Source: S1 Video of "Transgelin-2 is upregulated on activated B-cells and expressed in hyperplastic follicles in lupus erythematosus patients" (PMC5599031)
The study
The authors examine where TAGLN2 is found in B-cells in tissue and blood from lupus patients and controls, and use the human B-cell line Raji to study what TAGLN2 does in B-cell receptor signalling, the actin cytoskeleton and migration.

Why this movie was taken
It is the pre-stimulation recording (time 0) for a live-imaging experiment in which Raji cells are later stimulated with anti-human IgM+IgG. The cells were transiently transfected with GFP-tagged TAGLN2 (green) and LifeAct-TagRFP, a probe for F-actin (shown in magenta); where both signals overlap the merge looks white or grey. Cells were imaged 24 h after transfection in collagen-containing medium at 37°C and 5% CO2, by multi-photon microscopy (25x water objective, z-steps of 1.0 µm); raw data were Gaussian filtered. Single merged panel, 14 frames. No clock or scale bar is visible in the frames supplied; the frame interval is not stated, nor whether frames are single planes or projections.

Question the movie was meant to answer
Where are TAGLN2 and F-actin in Raji cells before stimulation, and how do their distributions compare?

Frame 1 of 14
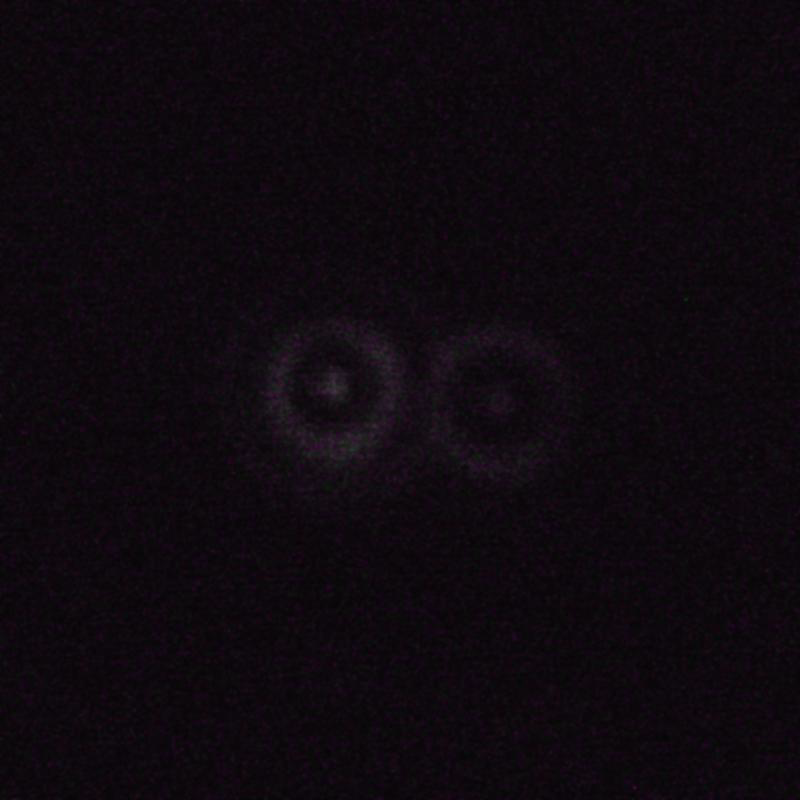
Raji cells are human B cells from a Burkitt lymphoma, and they carry a B-cell receptor (BCR) on their surface. In B cells generally, a thin cortex of actin filaments beneath the membrane supports the cell's shape and restrains receptor diffusion. When antigen, or here anti-IgM+IgG, crosslinks the receptors, signalling remodels that cortex, letting receptors cluster and the cell polarise or spread. TAGLN2 is a small calponin-family protein that, in other work including T cells, binds and stabilises actin filaments. The experiment asks whether TAGLN2-GFP already sits with F-actin, reported by LifeAct, or stays in the cytosol until the receptor is engaged.

No stimulus has been given, so any pattern here belongs to the resting state. Two neighbouring sources of signal, probably transfected cells or bright structures within them, give weak TAGLN2 and LifeAct signal. Each appears as a diffuse ring around a central spot. I would not read this as actin cortex around a nucleus: a bright object out of focus gives the same pattern, and both probes share it. The plane probably lies above or below the cells, and with 1 µm z-steps the series may move through depth rather than time. This frame therefore cannot yet show where either protein is.

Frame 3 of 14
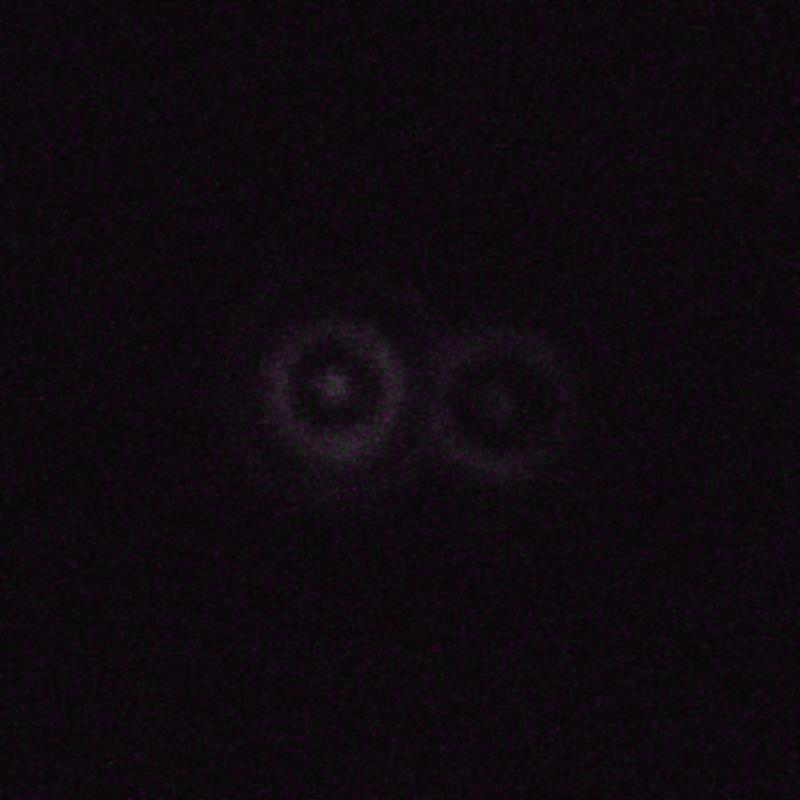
The two Raji sources show no clear response over this interval: neither TAGLN2 nor F-actin visibly redistributes, and neither source moves or changes shape. That fits unstimulated cells, but it is weak evidence for a quiet cortex. In living cells, cortical actin filaments generally turn over within seconds to a minute or so while the cortex as a whole keeps its form, and signal this faint and blurred would hide such turnover.

Both probes still share the same ring and central spot in each source, so the pattern remains better explained by defocused light than by TAGLN2 binding to cortical actin. The slight weakening of the spot in the dimmer source is close to the noise and should not be read as loss of either protein. If these frames step through depth, the focal plane has probably not yet reached the cell bodies; if they are time points, the pair simply stayed in place.

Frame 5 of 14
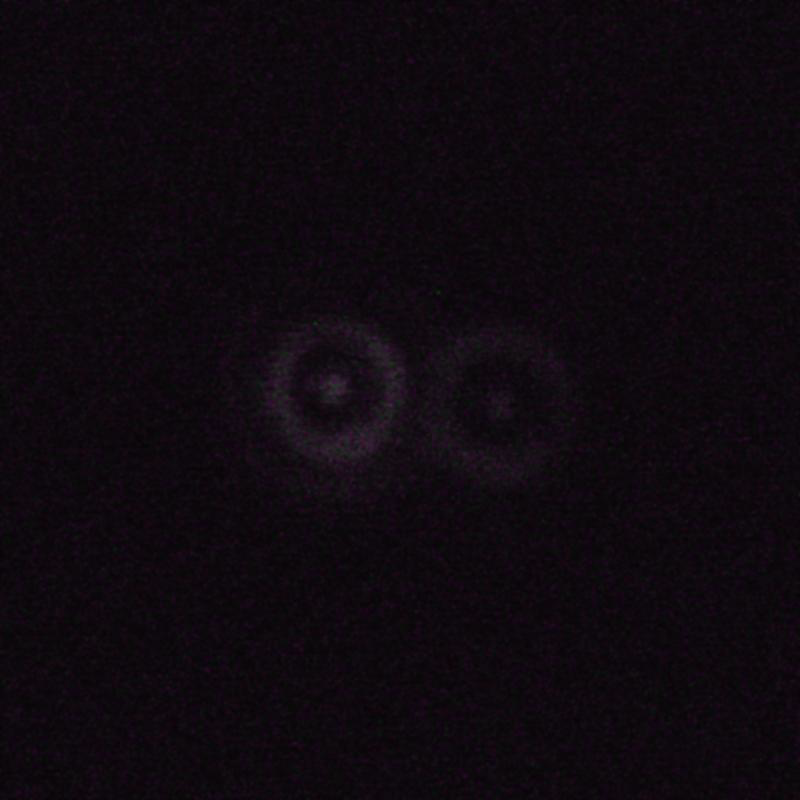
The Raji pair again shows no visible response: TAGLN2 and F-actin stay in the same faint ring-and-spot pattern, and neither source moves, spreads or polarises. The central spot of the dimmer source is discernible again, which supports reading its earlier weakening as noise rather than loss of either protein.

The brighter source's ring keeps the same diameter and thickness in both probes, so nothing suggests a thickening actin cortex. If TAGLN2 were being recruited to actin, its signal should change relative to LifeAct, and no such shift is detectable. At this signal level, though, cytosolic TAGLN2 and filament-bound TAGLN2 would probably look alike, so the resting distribution remains unresolved.

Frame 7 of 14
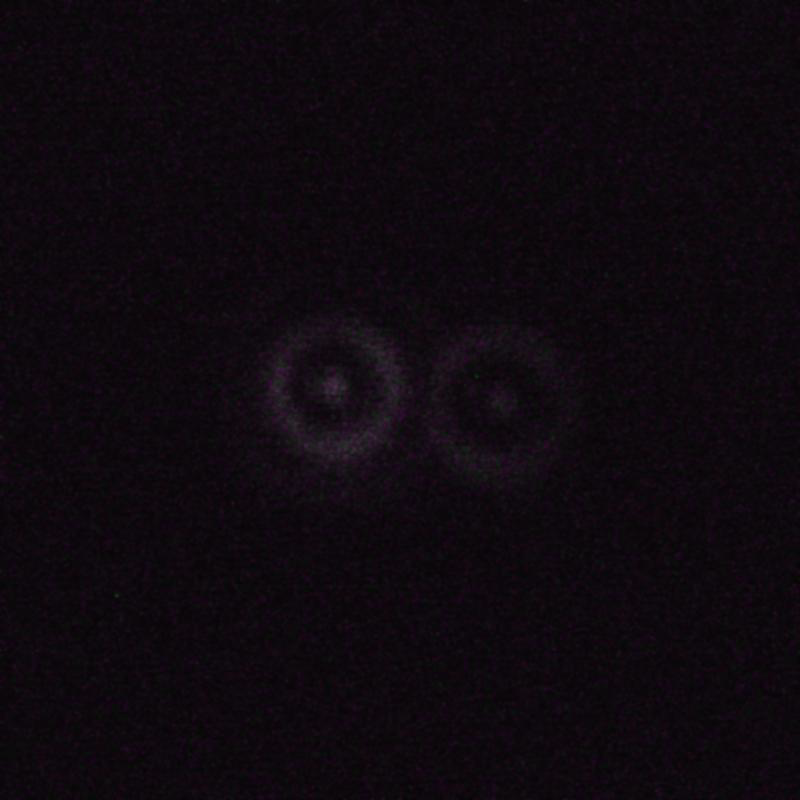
The unstimulated Raji pair holds its form: neither source crawls, polarises or extends a protrusion, and each ring keeps its diameter and central spot. The brighter source's ring has slowly gained about a tenth in signal since the first frame, in TAGLN2 and LifeAct alike, while its central spot has not clearly followed. Recruitment of TAGLN2 to actin should change one probe relative to the other, so a slight creep of focus is likelier, although a joint rise cannot be excluded.

The constant ring size weakens my earlier suggestion that the series steps through depth. In the companion recording of stimulated cells, which does cycle through depth, similar rings change size from one frame to the next and then give way to compact cell bodies. These frames are therefore probably repeated time points at nearly one focal position, outside the plane of the cell bodies. The pair has stayed put, as resting B cells without a receptor or chemokine cue often do, but without a frame interval this says little about motility. Whether TAGLN2 is bound to cortical actin at rest still cannot be judged.

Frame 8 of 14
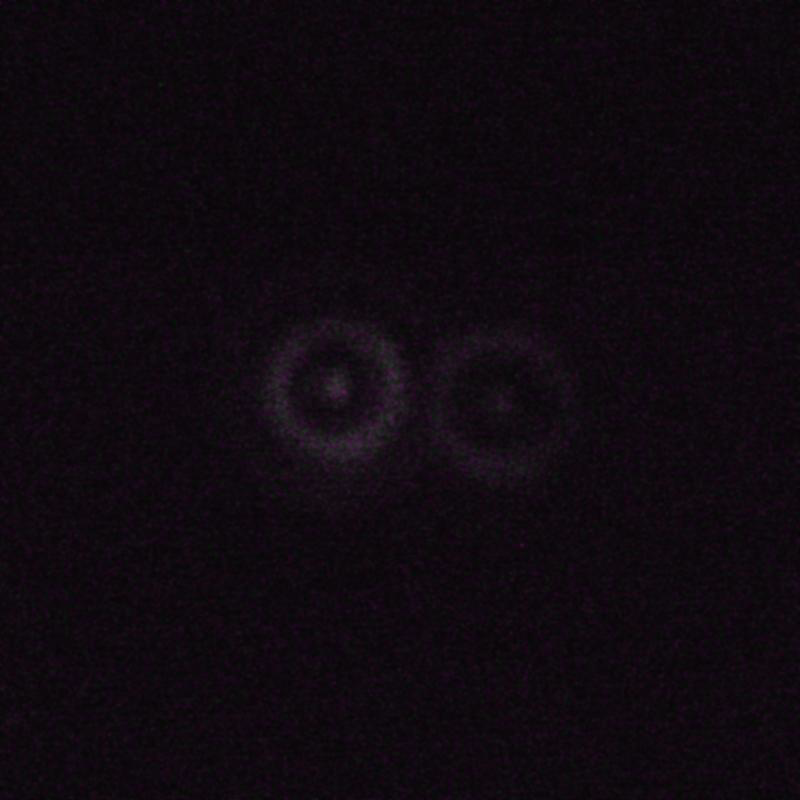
The unstimulated Raji pair does not visibly change over this single-frame interval: neither source moves or changes shape, and TAGLN2 and LifeAct remain together in the same ring and spot. The whole field, empty regions included, becomes slightly brighter partway down this frame, so that step comes from detection or stray light rather than from either protein. The dimmer source's spot is slightly fainter in TAGLN2, but it has faded and returned before, so this is not evidence that the protein is leaving.

The brighter source's ring is lopsided, one half carrying about one and a half times the signal of the opposite half in both probes. It has been so since the first frame, so it is a standing feature and not actin or TAGLN2 newly gathering at a pole; in defocused light, tilt or aberration could produce it. The persistent brightness difference between the two sources probably reflects uneven probe expression after transient transfection, or a difference in depth, rather than different activation states. The resting overlap of TAGLN2 with cortical F-actin stays unresolved.

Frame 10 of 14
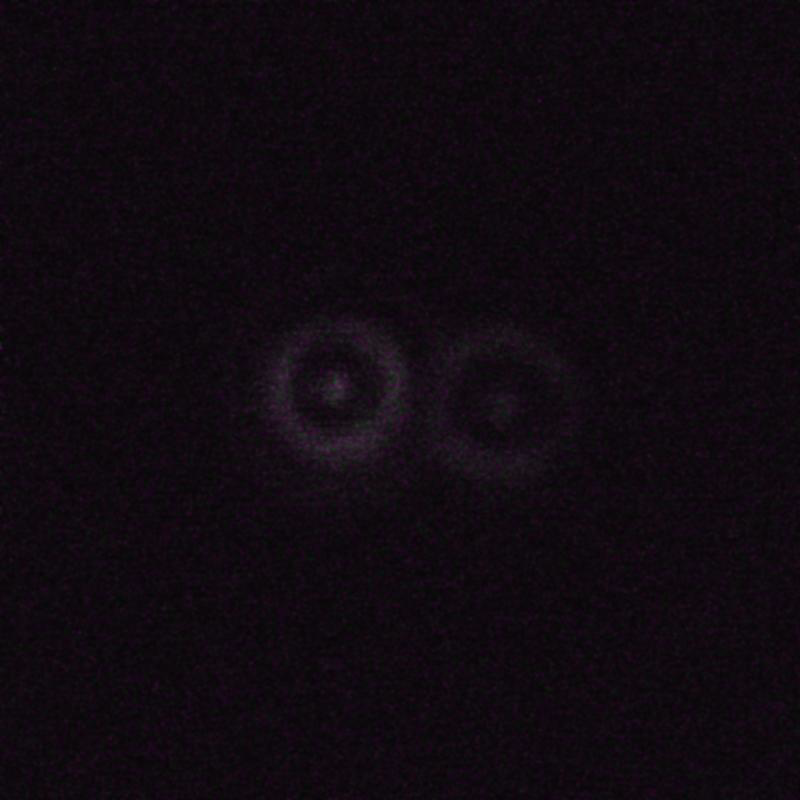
The unstimulated Raji pair still shows no visible response over these two frames: neither source shifts noticeably, spreads or polarises, and each keeps its ring and central spot at about the same size. The brighter source's ring looks slightly richer in LifeAct relative to TAGLN2-GFP, but the balance of the two probes flickers this much between neighbouring frames, so I would not read it as TAGLN2 leaving actin or as new filament assembly.

Resting does not mean silent. Burkitt lymphoma cells generally depend on tonic receptor signalling (PMC10403262), and their cortical filaments turn over continuously, but balanced assembly and disassembly would leave the overall distribution unchanged, as would simple inactivity. This recording cannot separate the two. It offers a baseline without gross movement, while defocused signal could hide protein moving between cytosol and cortex and cannot show whether TAGLN2 is bound to the cortex.

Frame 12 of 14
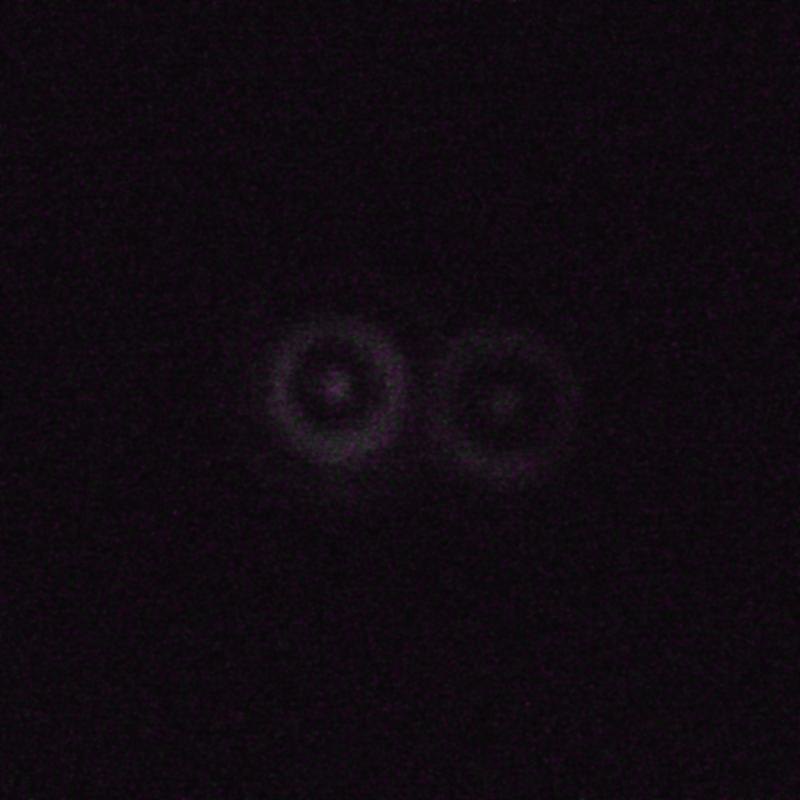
The unstimulated Raji pair still shows no visible response: neither source polarises or changes shape, and the rings and central spots keep their size. The slight LifeAct richness in the brighter source's ring has not lasted, which supports reading it as flicker rather than filament assembly. A small LifeAct-rich patch now sits on the rim of the dimmer source, but patches nearly as strong have appeared on both rings in single earlier frames, so I would not call it an actin focus.

The brighter source's ring stays about one and a half times stronger on the same side as before, and the dimmer ring is weakly stronger on that side too, in both probes. Two resting cells without a known shared cue would not be expected to polarise in parallel, so tilted or aberrated defocus is the likelier cause; light from the brighter source's halo also adds to the facing side of the dimmer ring. A common gradient cannot be excluded, but the asymmetry has not grown clearly in the brighter source. Whether TAGLN2 binds cortical F-actin at rest stays unresolved.

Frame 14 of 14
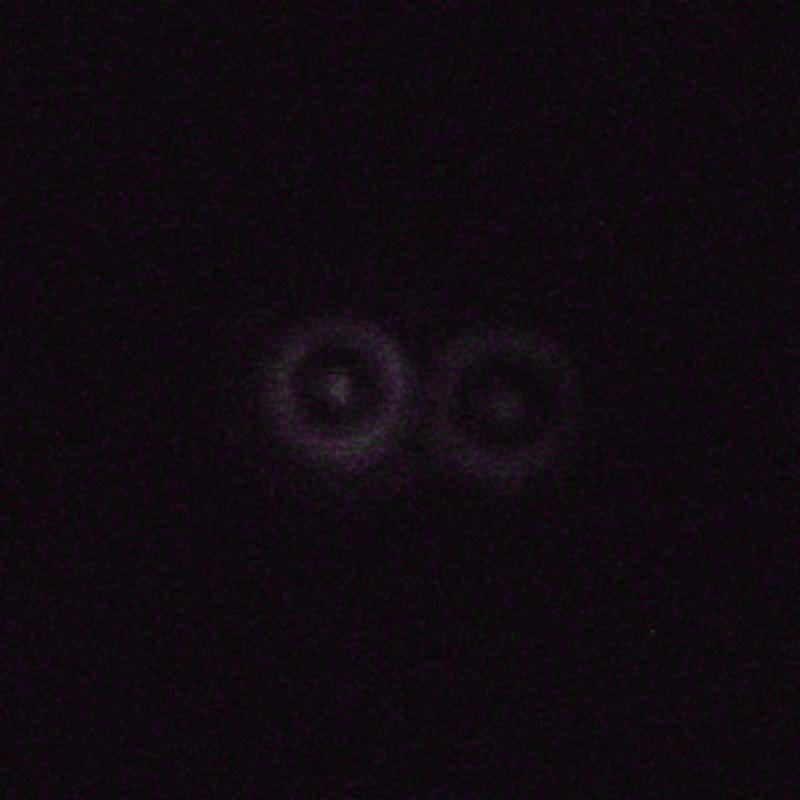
The unstimulated Raji pair ends the recording without a visible response: neither source extends a protrusion or changes shape, and TAGLN2 and F-actin signals stay together in both rings and central spots. Both sources have shifted together since the first frame, by about 4% of a ring diameter with their spacing unchanged, which fits drift of the sample better than two cells crawling in step. The LifeAct-rich patch on the dimmer source's rim has gone, so it was probably flicker rather than a growing actin focus.

Over the whole recording both probes have risen slowly in both rings, most clearly in the brighter source, where LifeAct and TAGLN2 gained roughly 13% and 18%. No stimulus was given and the two rose together, so slow focus creep is likelier than actin assembly or TAGLN2 recruitment. Rings made by defocus do not map the cell edge, and protein could move between cytosol and cortex largely unseen. In resting B cells TAGLN2 could already bind cortical filaments, or remain mostly cytosolic until BCR signalling remodels them; separating these needs in-focus planes through the cell bodies.

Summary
Raji B cells, like other B cells, rest with a thin actin cortex; in resting B cells it restrains B-cell receptors and keeps tonic signalling low (PMC9351708). Receptor crosslinking normally remodels this cortex, and TAGLN2, known to bind and stabilise actin filaments, could join before or after that signal. This recording precedes stimulation. The frame interval is unknown, so times are frame numbers.

From frame 1 to 14, two neighbouring sources, probably transfected cells, carry weak TAGLN2-GFP and LifeAct signal in a ring around a central spot. Neither source visibly spreads, polarises or extends a protrusion, and ring sizes stay constant. Both shift together by about 4% of a ring diameter, which fits drift better than crawling. Both probes rise slowly, by roughly 5–18% in the rings, probably through focus creep. LifeAct-rich patches, as around frame 12, did not last. The rings are best read as out-of-focus light: the companion recording of stimulated cells shows a pair with the same spacing and nearly the same rings at one depth, and compact bright bodies, narrower than the rings, a few frames deeper. Actin turnover beneath this steady pattern would go unseen.

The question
The movie hardly answers the question. Both probes are present in both sources and show the same ring and spot throughout (frames 1, 5, 8, 10 and 14), with no lasting separation. That shows co-expression and coarse overlap within each source. It does not show peripheral TAGLN2, because out-of-focus light gives both probes the same rings wherever they sit in the cell. Even in focus, thin lymphocyte cytoplasm lies against the cortex, so cytosolic TAGLN2 would overlap LifeAct too. No frame shows TAGLN2 bound to cortical filaments, or free of them, and the movie alone cannot show a stimulus effect. In other work, TAGLN2-GFP did colocalise with F-actin-rich regions in Raji cells and gathered at the contact with T cells (PMC4883795), so resting association is plausible but not demonstrated here.

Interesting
1. Both sources keep the same spacing through frame 14. They could be adhering B cells, recent daughters or chance neighbours in the collagen. Confidence in the steady spacing is high, in any bond low. A membrane dye, longer tracking and LFA-1/ICAM-1 blocking would test this.

2. One source stays dimmer in both probes. Unequal plasmid uptake or depth could explain it; in the companion recording the balance between two similar sources changes with depth. Confidence in the difference is high, in its cause low. It matters because Lifeact can alter actin in a dose-dependent way (PMC6397297), and excess TAGLN2 may stabilise filaments. Focal stacks with a volume dye, and endogenously tagged TAGLN2 compared across expression levels, would separate these causes.

3. The brighter ring is about one and a half times stronger on one side from the first frame, the dimmer ring more weakly on the same side, and both have a central spot. Parallel polarity, or a central actin- and TAGLN2-containing structure, is possible, but optical aberration is more likely, since similar spots and lopsided rings come and go with depth in the companion recording. Confidence in a biological cause is low. Imaging beads at the same depth, rotating the sample, and in-focus stacks with nuclear and cytosolic markers would decide.

